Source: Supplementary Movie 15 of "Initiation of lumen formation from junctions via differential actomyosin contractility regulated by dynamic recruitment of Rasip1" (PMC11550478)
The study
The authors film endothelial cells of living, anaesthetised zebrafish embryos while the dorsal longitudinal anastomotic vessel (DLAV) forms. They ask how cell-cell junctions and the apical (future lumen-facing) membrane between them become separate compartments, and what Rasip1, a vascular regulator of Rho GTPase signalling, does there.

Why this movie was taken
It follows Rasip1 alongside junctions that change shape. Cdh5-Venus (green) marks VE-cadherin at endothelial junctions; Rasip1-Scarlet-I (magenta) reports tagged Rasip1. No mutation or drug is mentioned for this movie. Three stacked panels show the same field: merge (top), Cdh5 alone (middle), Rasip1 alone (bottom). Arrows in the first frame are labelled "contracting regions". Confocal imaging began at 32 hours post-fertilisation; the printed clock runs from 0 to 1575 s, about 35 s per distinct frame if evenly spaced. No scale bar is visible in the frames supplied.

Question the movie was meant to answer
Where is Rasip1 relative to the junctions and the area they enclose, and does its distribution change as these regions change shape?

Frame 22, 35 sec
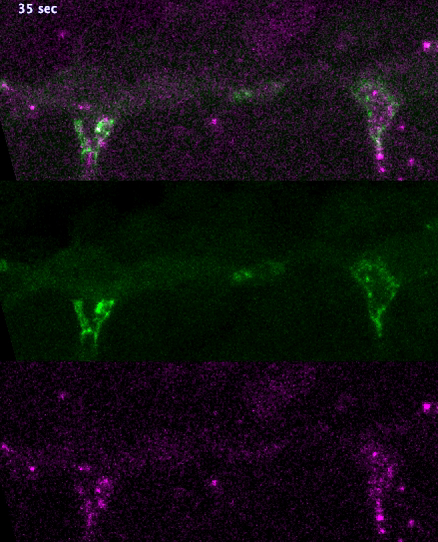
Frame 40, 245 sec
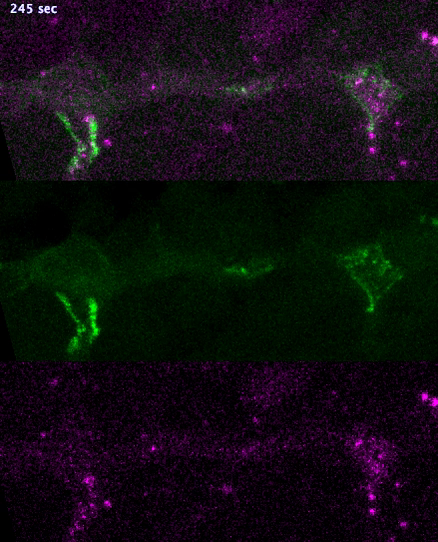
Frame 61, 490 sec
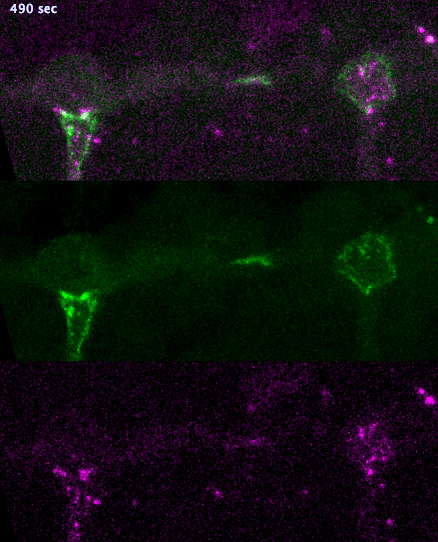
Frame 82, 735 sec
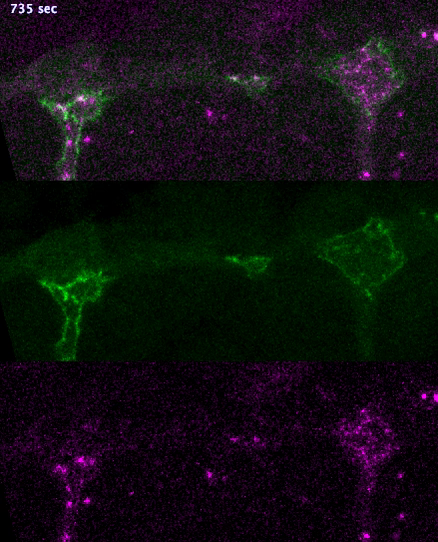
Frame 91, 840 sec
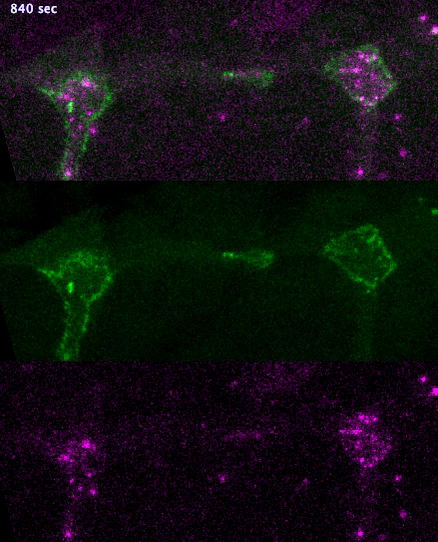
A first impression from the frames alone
Rasip1 surges on shortening, apposed junctions without a matching VE-cadherin rise, then falls once a ring forms. Seen: between about 280 and 420 s the arms shorten to stubs. Their Rasip1 changes from a dip to bright overlap with Cdh5, roughly doubling by the earlier notes' estimate, while Cdh5 does not brighten. By 490 s a ring has closed and Rasip1 remains mainly at its two upper corners. Simple crowding of the junction should concentrate both markers, so this points to timed recruitment. Known: Rasip1 acts with Rap1 and ArhGAP29 to limit RhoA tension. Inference: Rasip1 may load onto junctions late in contraction, as a brake or as preparation for reopening. Compressed apical membrane between unresolved junctions is the main alternative.

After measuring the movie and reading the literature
Rasip1 concentrates on junctions as they shorten
As two cell-cell contact lines in one forming fish blood vessel shortened, the regulator Rasip1 became about two to three times denser on them while VE-cadherin changed little, which is what the source paper already shows for this same spot.

Cause cannot be tested in this movie: it carries no myosin, RhoA or apical-membrane marker. What can be tested is whether Rasip1, a regulator that restrains RhoA, rises on contacts as they shorten while VE-cadherin does not.

On both arms of the V it does. Between 280 and 420 s the left arm shortened from 46 to 20 px, Rasip1 density rose 2.7-fold and Cdh5 1.3-fold; on the right Rasip1 rose 1.7-fold with Cdh5 flat. The ratio rose in a fixed-length tip too, so this is not a measuring region shrinking onto a bright spot. Background and the neighbouring rosette stayed steady.

The count is 2 of 3 regions marked by the authors. In the third, the whole-stub ratio did not follow length (rho -0.27, p=0.33), although its tip ratio did (rho -0.84). A central contact that was not marked brightened in both channels without a ratio change.

Several measurements limit the claim. Left-arm Cdh5 rises modestly. The starting dip is a fall from an earlier higher level. Rasip1 is still high at 490 s and drops at 525-560 s. No late loading is resolved. Summed Rasip1 rises only 15-34% on the arms and falls about 40% over the third region's shortening, while summed Cdh5 falls 33-62%. Recruitment and selective retention therefore cannot be fully separated.

No other opened movie repeats the two-marker test. Movie 16 gives Rasip1-only support, a shortening streak with a brighter end, but its total signal halves. Movies 18 and 19 show Rasip1 hotspots by eye.

The source paper already reports the finding. Fig. 6D displays this very V with arrowheads on both stubs, and the text says Rasip1 is highly enriched along constricting junctions and then returns to the apical domain. Fig. 6H shows Podxl1 staying even where Rasip1 concentrates. RhoA activation recruits Rasip1 (Figs 8F,G and S9), and the model figure draws the shuttling. The nearest other paper I opened, from the same group, shows Heg1 arriving at constricting junctions (PMC11564304).

The published explanation, tension-linked relocation of Rasip1, remains the best, at about 65% for this event. Selective loss of VE-cadherin is the main rival. The brake and reopening ideas are inferences. What is left as new is a small time course and the summed-signal caveat, so the score is low.

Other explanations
1) Selective loss or sliding out of Cdh5 with Rasip1 retained, as main cause: about 20%. For: summed Cdh5 falls 33-39% on the arms and 62% in the third region while Rasip1 changes +34%, +15% and -40%. Against: Rasip1 also rises in a fixed tip. Sums depend on hand-set endpoints.
2) Compressed apical membrane between apposed junctions: about 10%. For: arms look like apposed double lines at t=0. Against: Podxl1 stays even in Fig. 6H, in another cell. No such marker on these arms.
3) A Rasip1 punctum drifting over the tip in projection: about 4%. For: puncta are present, the right tip is blob-like at 280-385 s and puncta lie along the third stub. Against: the left signal is linear along Cdh5.
4) Gain, bleaching or saturation: about 1%. Controls flat; right-arm Cdh5 could be slightly clipped.

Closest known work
PMC11550478 (opened; source): same event, frames and conclusion. New here is only a ratio-versus-length time course for three regions of one movie, and the summed-signal caveat.
PMC11564304 (opened by search terms; same group): Heg1-GFP recruited to constricting DLAV junctions at the onset of constriction, with kymographs. Same behaviour for Rasip1's partner; different protein.
PMC4733052 (abstract only): HEG1 binds Rasip1 and localises it to forming endothelial junctions; no contraction timing in the abstract.
PMC8380458 (abstract only): rasip1 mutant zebrafish junction and lumen defects.

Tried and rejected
Global gain, focus or bleaching: rejected. ROI shrinking onto a bright tip: rejected for the arms by the fixed 15-px tip. Panel misregistration: offsets 181 and 361 px by correlation. Late loading: no consistent lag at 35 s sampling. Generalising to every marked region: whole-stub test failed in the third. Central contact: no link, unstable segmentation. Stem junction control: unusable, ratio 0.21-0.69 from puncta. Movie 3: wrong stage.

